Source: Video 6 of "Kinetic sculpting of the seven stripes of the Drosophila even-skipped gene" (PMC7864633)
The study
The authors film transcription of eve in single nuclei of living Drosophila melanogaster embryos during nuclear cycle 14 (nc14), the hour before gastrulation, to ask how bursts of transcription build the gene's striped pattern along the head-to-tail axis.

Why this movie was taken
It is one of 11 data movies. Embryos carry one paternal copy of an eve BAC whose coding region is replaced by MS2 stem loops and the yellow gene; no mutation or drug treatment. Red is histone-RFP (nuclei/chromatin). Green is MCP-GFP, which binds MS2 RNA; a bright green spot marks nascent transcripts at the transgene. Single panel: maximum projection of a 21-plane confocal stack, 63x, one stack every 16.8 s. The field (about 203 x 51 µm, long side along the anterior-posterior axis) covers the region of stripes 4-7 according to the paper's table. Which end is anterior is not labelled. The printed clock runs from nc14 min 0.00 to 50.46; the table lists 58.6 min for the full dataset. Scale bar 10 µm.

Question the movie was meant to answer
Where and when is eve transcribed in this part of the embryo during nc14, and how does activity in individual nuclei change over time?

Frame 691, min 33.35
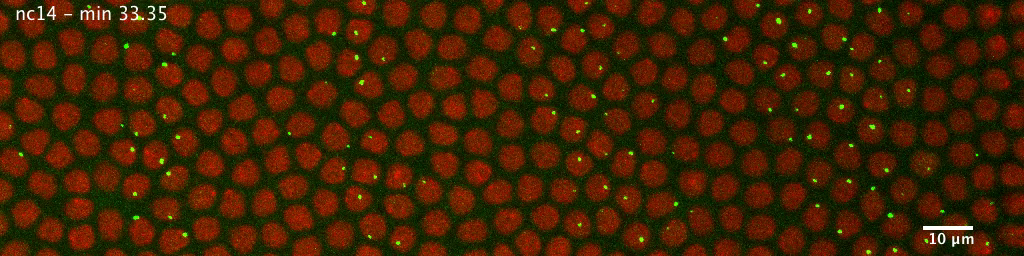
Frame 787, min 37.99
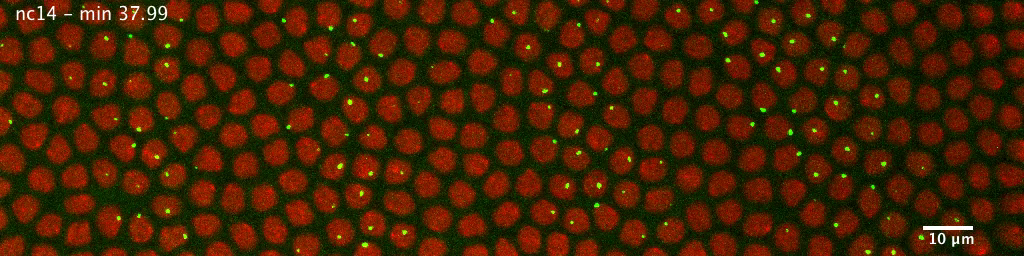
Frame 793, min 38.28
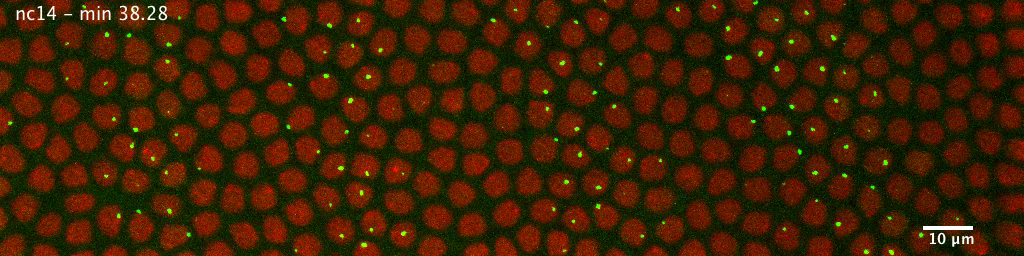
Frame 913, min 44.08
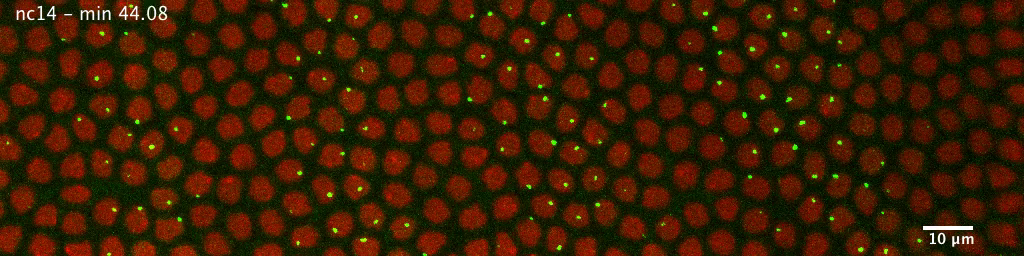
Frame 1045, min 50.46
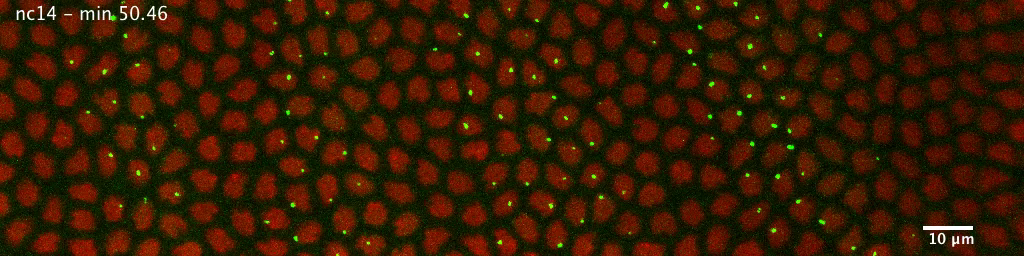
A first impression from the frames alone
Recently active nuclei seem to keep a raised diffuse MCP-GFP signal after their transcription spot disappears. Seen: the upper flank nucleus has a clear spot at 38.86 min and is almost spotless at 40.31 min, yet its nucleoplasm then has a higher MCP-GFP to histone-RFP balance than never-active neighbours on its posterior side. The lower nucleus looks similar after its spot goes. In the wide view, scattered nuclei with this look lie within or just behind the retreating stripes. The notes treat MCP-GFP only as spots. Inference: released MS2 RNA bound by MCP-GFP may linger in the nucleus, leaving a record of past output as the stripe moves on. Other readings: less histone-RFP in those nuclei, a depth difference, or many weak out-of-focus signals. This is a visual impression, not measured.

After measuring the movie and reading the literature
Nuclei keep a fading trace of gene activity
In four filmed fly embryos, the green protein that labels new eve RNA stayed raised throughout a nucleus for minutes after its bright transcription spot went out (85 of 87 late cases about a minute later), in step with how much that nucleus had recently transcribed.

The tests that would settle the cause, FISH, an embryo without MS2 and raw z-stacks, are not available. What follows shows a persistent nuclear signal; that RNA carries it is inferred.

The first reader thought that nuclei at the trailing edge of eve stripes keep a faint green glow after their transcription spot goes. Measurement confirms this. With green brightened, rounded nuclear disks stand out in and behind the stripes. I tracked nuclei, masked spots, and compared nuclear green with nearby cytoplasm. About a minute after a strong spot was lost late in the movie, 23 of 23 nuclei were raised relative to quiet neighbours; across four movies it was 85 of 87 events. At 8.7 minutes after mid-movie losses it was still 43 of 50. The excess stops at the nuclear edge.

Of the two nuclei named by the reader, as matched by position and time, the lower one is a clean case. The upper one is also raised in green, but has less red, which exaggerates its look.

Timing separates memory from glare. When a spot first appears there is no excess for several minutes. Current spot brightness alone explains 2% of the diffuse signal; a fading sum of the nucleus's own past spots explains 56%, against at most 24% for histories borrowed from nuclei at the same head-to-tail position. The three other movies give 63-78%.

The best reading is that released RNA, bound by MCP-GFP, remains in the nucleus for roughly 8-16 minutes. The best-fitting delay of about two minutes resembles the 140 s transit time in Figure 4A. Intact RNA cannot be told from fragments.

Some results count against a simple picture. Cytoplasm beside these nuclei is slightly brighter too (18 of 23), and in EVE_D8 red is also higher (10 of 13). A first, cruder test gave mixed results.

One feature was not in the first report. In 106 of 124 onsets across four movies, the rest of the nucleus dims slightly after a spot appears, in the main movie even far from the spot. Depletion of free MCP-GFP would explain this but is untested, and in EVE_D8 red drops as well.

All figures of the source paper were opened; they plot spots or inferred bursts only. The nearest paper opened, on zebrafish, already shows transcribed RNA dwelling in embryonic nuclei. What is left as new is the per-nucleus record of eve activity behind a moving stripe, visible in ordinary MS2 movies, so this is a new case of a known kind. Garcia et al. 2013 could not be opened.

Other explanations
(a) Less histone-RFP or crosstalk: for the group, raw green rises in 22/23 while red does not differ (14/23, +1.65+-1.40). True in part for the upper named nucleus, whose red is low. As a general cause, about 2%.
(b) Depth, focus or illumination: regressions adjust for RFP, area and AP; same-AP shuffles fall short. In EVE_D8 red also differs, so depth may contribute there. About 5%.
(c) Light from the live spot or hidden weak spots: no excess at onset; current-spot coefficient negative given history. About 3%.
(d) MCP-protected fragments or prematurely ended transcripts instead of intact RNA: cannot be distinguished. About 15%, mostly within the main reading.
(e) RNA in cytoplasm above or below the nucleus in projection: the sharp outline argues against it, the cytoplasmic rise mildly for it. About 8%.
(f) Stripe-patterned MCP-GFP import unrelated to RNA: does not predict dependence on own history within AP bins. About 3%.
For the onset dip: depletion of free MCP-GFP by the new spot, versus residual masking or compression effects near bright spots, or a depth change. The dip persists far from the spot, but in EVE_D8 red drops as well (12/13).

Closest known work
Nearest opened: PMC9854193 (passages): dCas13 imaging in live zebrafish embryos shows transcribed RNA in the nucleoplasm and rate-limiting, variable export. Same: released RNA dwelling in embryonic nuclei. Differs: organism, label, single particles. Left as new: per-nucleus dependence on past eve output, a trail behind a moving stripe, a several-minute decay and an onset dip, in an ordinary fly MS2 movie.
PMC7864633 (source, opened): same movies, spots only.
PMC7982776 (opened, passages): Drosophila MS2 protocol; subtracts background as unbound MCP-GFP with one fitted line per movie; no history dependence in passages read.
PMC8077512 (opened, passages): hb-MS2 in fly embryos; transcription site and cytoplasmic mRNAs.
PMC11611909, PMC5557608 (abstracts in search only): long nuclear mRNA half-lives in mouse cells; export rates in Drosophila cells.
PMC3828032 (Garcia 2013) could not be opened, so an earlier remark there is not excluded.

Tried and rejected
First spot-off test, by lifetime output in nuclei silent for 12-20 images: weak or mixed (-0.26 to +2.47; negative at 40.6 min with 16 and 13 nuclei). A likely but not separately tested reason is that it pooled nuclei active only in the early wave, whose excess had decayed. A non-decaying total fits worse (R2 0.51 versus 0.63, both with the current-spot term). Current spot alone fails (0.02). Red as the general cause is rejected, but low red contributes to the upper named nucleus. The claim that red never differs is withdrawn because of EVE_D8. RNA numbers were not attempted.

